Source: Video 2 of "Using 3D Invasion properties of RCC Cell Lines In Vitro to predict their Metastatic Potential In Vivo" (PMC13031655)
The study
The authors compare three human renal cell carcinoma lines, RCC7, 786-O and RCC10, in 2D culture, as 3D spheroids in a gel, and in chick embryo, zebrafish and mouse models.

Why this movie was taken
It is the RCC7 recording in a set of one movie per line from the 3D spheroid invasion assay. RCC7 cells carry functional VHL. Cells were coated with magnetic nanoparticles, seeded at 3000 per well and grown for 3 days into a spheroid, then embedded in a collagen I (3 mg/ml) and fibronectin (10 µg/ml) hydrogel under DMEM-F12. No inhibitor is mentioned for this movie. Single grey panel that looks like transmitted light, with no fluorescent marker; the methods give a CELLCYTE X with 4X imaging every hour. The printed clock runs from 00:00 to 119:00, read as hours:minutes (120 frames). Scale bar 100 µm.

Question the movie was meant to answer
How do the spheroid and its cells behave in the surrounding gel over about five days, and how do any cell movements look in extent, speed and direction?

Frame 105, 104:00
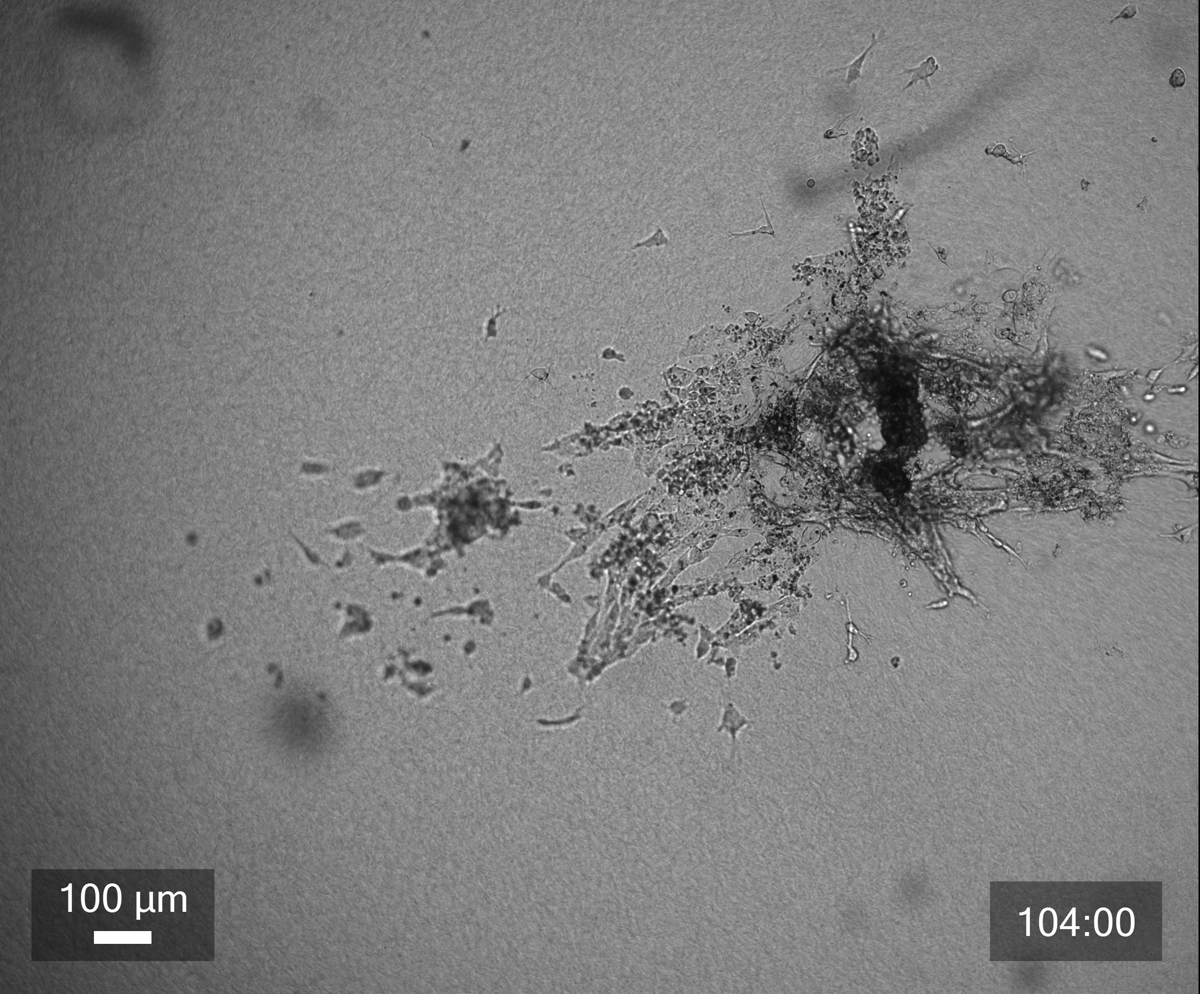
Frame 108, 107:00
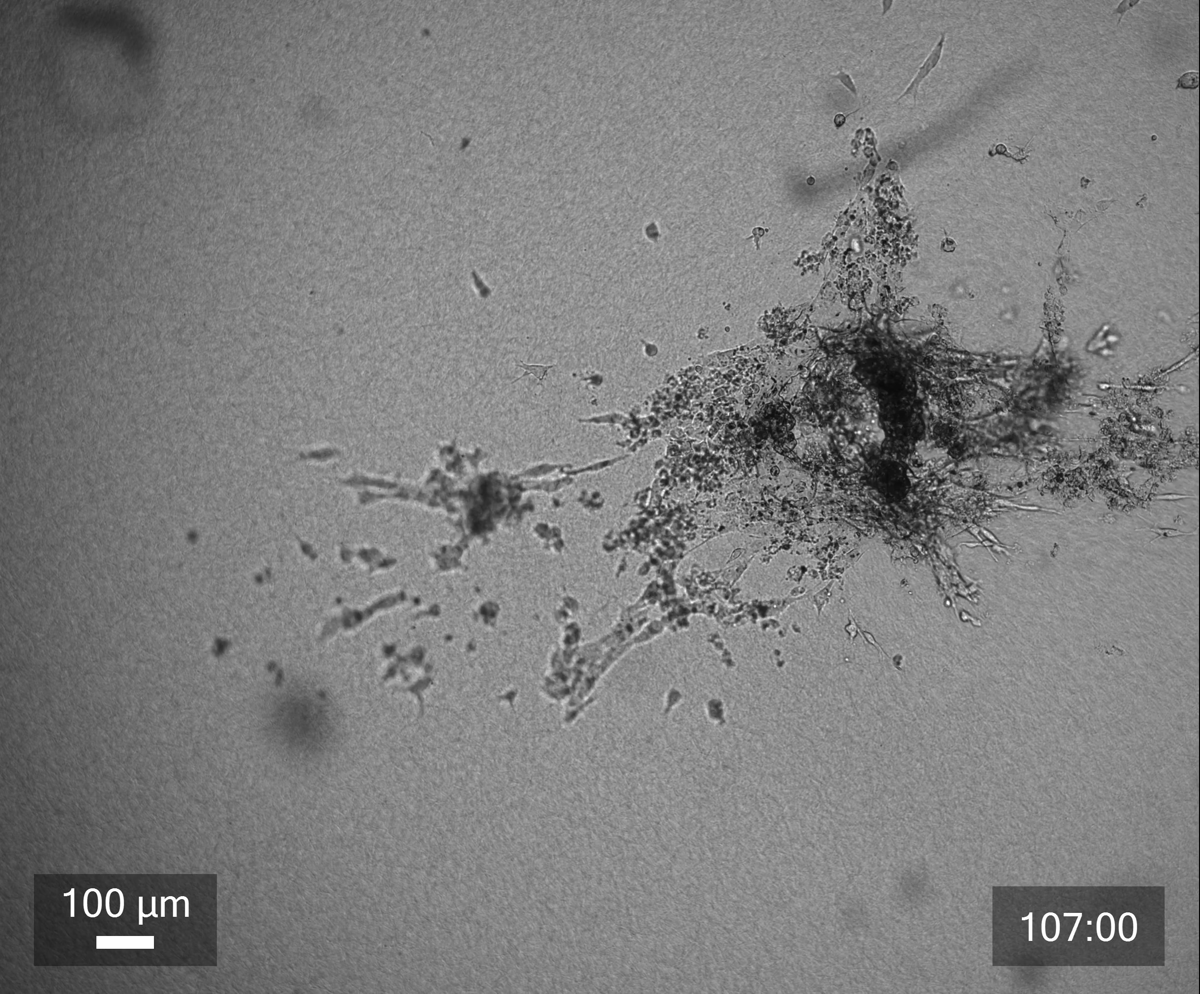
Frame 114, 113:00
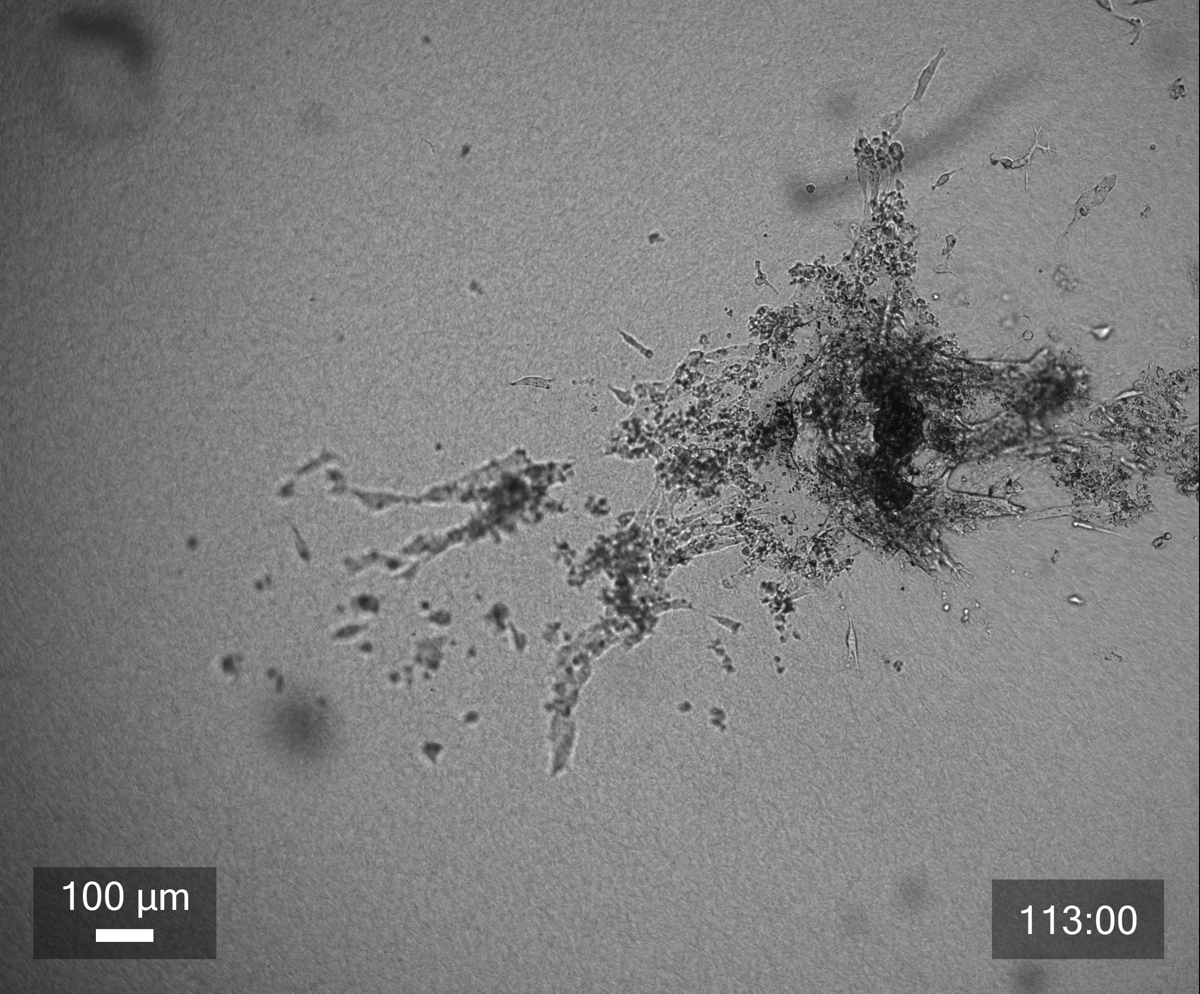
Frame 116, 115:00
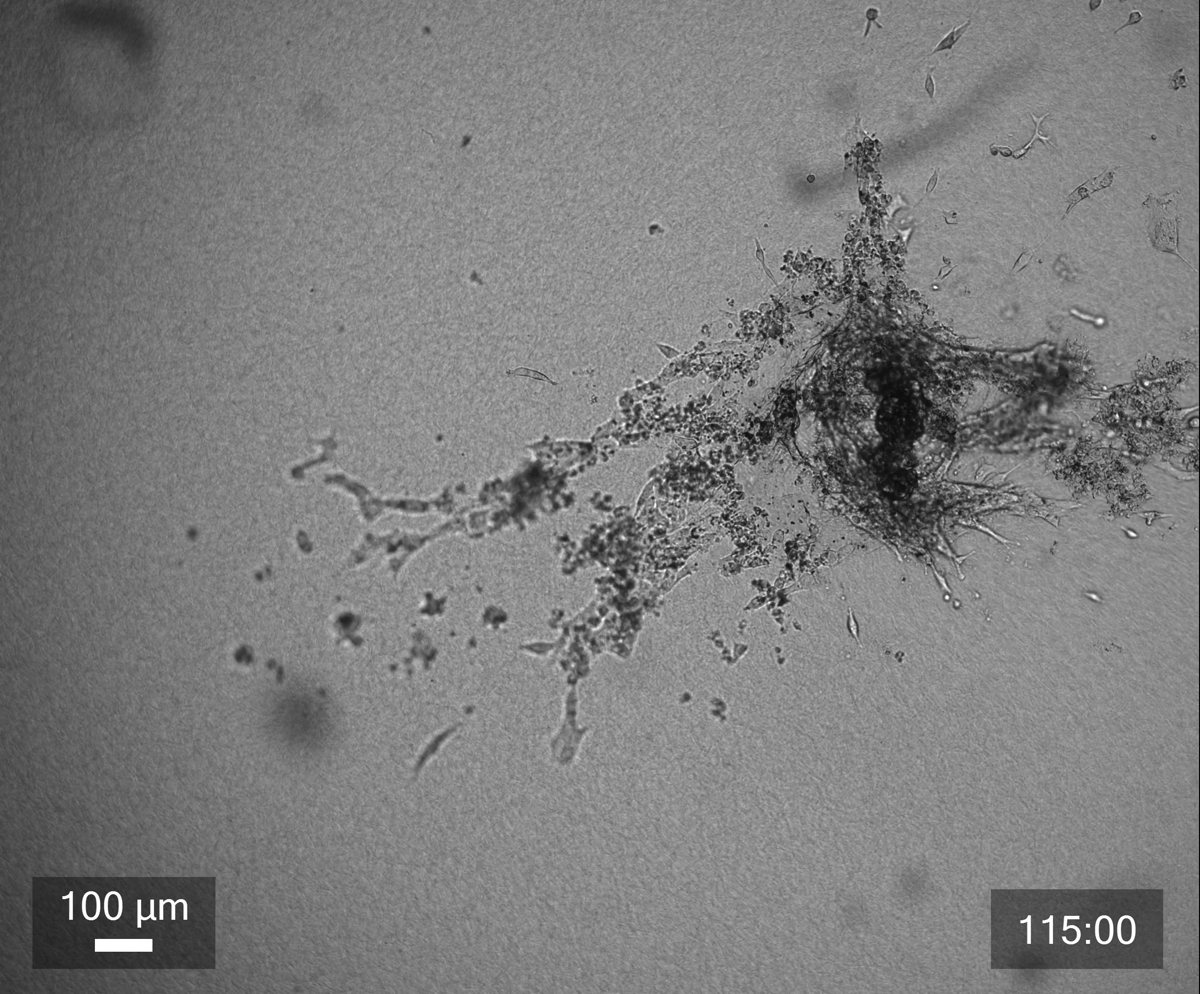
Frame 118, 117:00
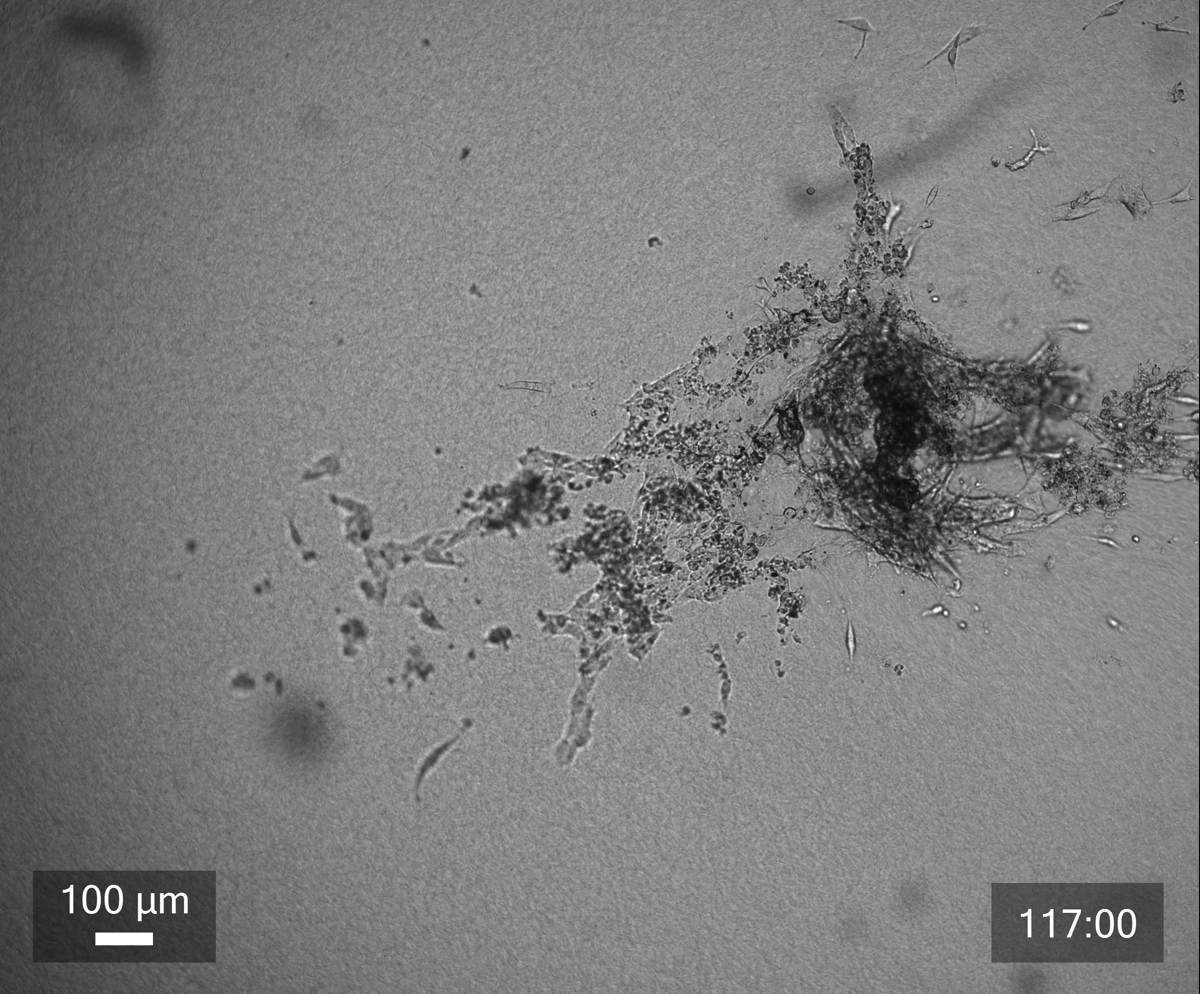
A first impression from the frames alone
A shed multicellular cluster repeatedly reconnects with the parent sheet. Seen: the cluster stands free at 104:00, is bridged at 107:00, is free again at 108:00-113:00, is tied by a cord at 115:00, and at 119:00 links the sheet to a branched chain of leaders. It also moves inward as the cord forms. Established: collectively invading carcinoma cells can retain cadherin contacts, and single and collective modes can interconvert. Inference: detachment here is mechanical and reversible rather than a lasting loss of adhesion, so counts of detached cells at one endpoint would depend on the hour of imaging. Repeated re-joining across gaps of tens of micrometres could be chance encounter, or guidance by aligned fibres, retraction fibres or chemical signals between the bodies.

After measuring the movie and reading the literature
Shed kidney cancer cell cluster rejoins its sheet
One clump of kidney cancer cells that broke off the front of an invading sheet touched it again in a single hourly frame, broke free, then moved back and stayed attached, so whether this clump counted as detached depended on the hour of imaging.

Late in this movie an invading sheet of RCC7 renal carcinoma cells carries a dense multicellular knot at the tip of its upper arm. Between 101 and 104 h the sheet behind the knot thins to a few strands and parts, while the knot barely moves. Elongated cells on the knot keep pointing across the gap. At 107 h they form a bridge; one hour later it is gone. The knot then stands free for six frames behind roughly 28-42 µm of bare gel, and from 114 h it is joined until the movie ends. A threshold scan agrees: strong links up to 103 h, at 107 h and from 114 h, weaker ones between. So one cluster reconnected twice, once lastingly and once in a single frame. The single-frame bridge fails a stricter threshold, and a cruder fixed threshold flags extra merges at 105 and 110 h that are not seen by eye.

The knot moved about 150 µm toward the sheet while debris on its outer side stayed still. About 80 µm of this came before the lasting contact, and soon after contact it stepped about 14 µm outward. Cord contraction therefore cannot be the whole cause.

What could not be tested comes first in judging cause: there is no z-stack, adhesion marker, collagen image or chance simulation. Other detached bodies here show no net drift toward the spheroid (-0.3 ± 0.6 µm/h, 191 non-independent steps), and the gap is a few hours' travel at measured speeds. The simplest account is that cohesive, motile cells explore a narrow gap, meet and stay. Directed retrieval of this one cluster is possible but untested. The knot is blurrier than the sheet, so depth overlap could explain the brief bridge, less easily the late, thickening link.

Of three shed groups followed by eye, two rejoined. A group shed at 67 h did not, and had fragmented by about 90 h. In a second RCC7 well an arm's head group is cut off at 66 h and back by 70-72 h by eye, though segmentation still reports 5-16 µm gaps afterwards. Sampled RCC10 frames show no shed cluster; 786-O was not resolved.

The passages and figures read in the source paper report invasion extent, speed and single-cell tracks, not cluster shedding or rejoining; its patient-tumoroid figure was not opened. Aggregates that extend cells, form cables and pull together are already described in Matrigel. What remains is a renal, collagen, same-parent case of that known kind. 'Detached' at one hour was not a stable state for this cluster; a mechanical cause and intact adhesion remain inference.

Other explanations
1. Directed retrieval (aligned collagen, retraction fibres, chemical signal or cable contraction), about 20%. For: about 150 µm inward travel, protrusions pointing at the sheet, published cable contraction. Against: about 80 µm of travel precedes the lasting contact, and the first frames after contact include a step of about 14 µm outward, both against pulling by the cord; no population drift.
2. Projection overlap at different depths, about 10% for the lasting link and about 30% for the one-frame bridge. For: one 4X plane; the cluster is blurrier than the sheet edge (texture ratio 0.40-0.50 against 0.61-0.78); the 107 h bridge fails the strict threshold. Against: the late link persists for six frames and thickens.
3. Gel or stage movement, about 3%. Against: debris on the outer side still within 2 px. A loose clump in the gap shifted 5-11 px inward at 112-115 h with falling match scores, so small local strain or pushing is not excluded.
4. Segmentation flicker, about 2% for the whole sequence. For: a check flags extra merges. Against: the same sequence is seen by eye and in the threshold scan.

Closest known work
Nearest: PMC4366230 (passages opened). Tumour aggregates in Matrigel extend 'probe' and 'facilitator' cells that touch, form a multicellular cable and contract, pulling the smaller aggregate into the larger; probes extend in random directions. Same: a small cluster extends cells, a link forms, the cluster ends up at the larger body. Differs: independent aggregates in Matrigel with 3D reconstruction; here the cluster came off the same sheet, in collagen, and half the travel precedes the lasting link.
PMC5338862 (passages opened): the same in melanoma, including a bridge that formed and then separated in an antibody-treated culture, resembling the failed bridge here.
PMC6176993 (passages opened): collective-to-single switching in breast tumours; the passages read describe no rejoining of clusters.
PMC6109049 (abstract only): collagen concentration and TGF-beta shift individual to collective dissemination.
Left as new: only the setting, a renal carcinoma cluster that leaves and rejoins its own parent sheet in collagen.

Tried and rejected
- First drift script failed on a library argument; rerun as a check.
- A single fixed threshold for 'connected' was too noisy: a check flags many one-frame merges, including this cluster at 105 and 110 h. Eye reading and the link-strength scan were used instead.
- In some frames of a check the probe fell on holes or background (for example 106-108, 110 and 115 h at the strict threshold), giving impossible areas and inflated gaps; gap values are quoted only from frames where it landed on the cluster.
- The group shed at 67 h was tested as a second example and rejected.
- Debris in the gap as a gel-strain gauge was inconclusive.
- No random-walk simulation of reconnection rate was run.

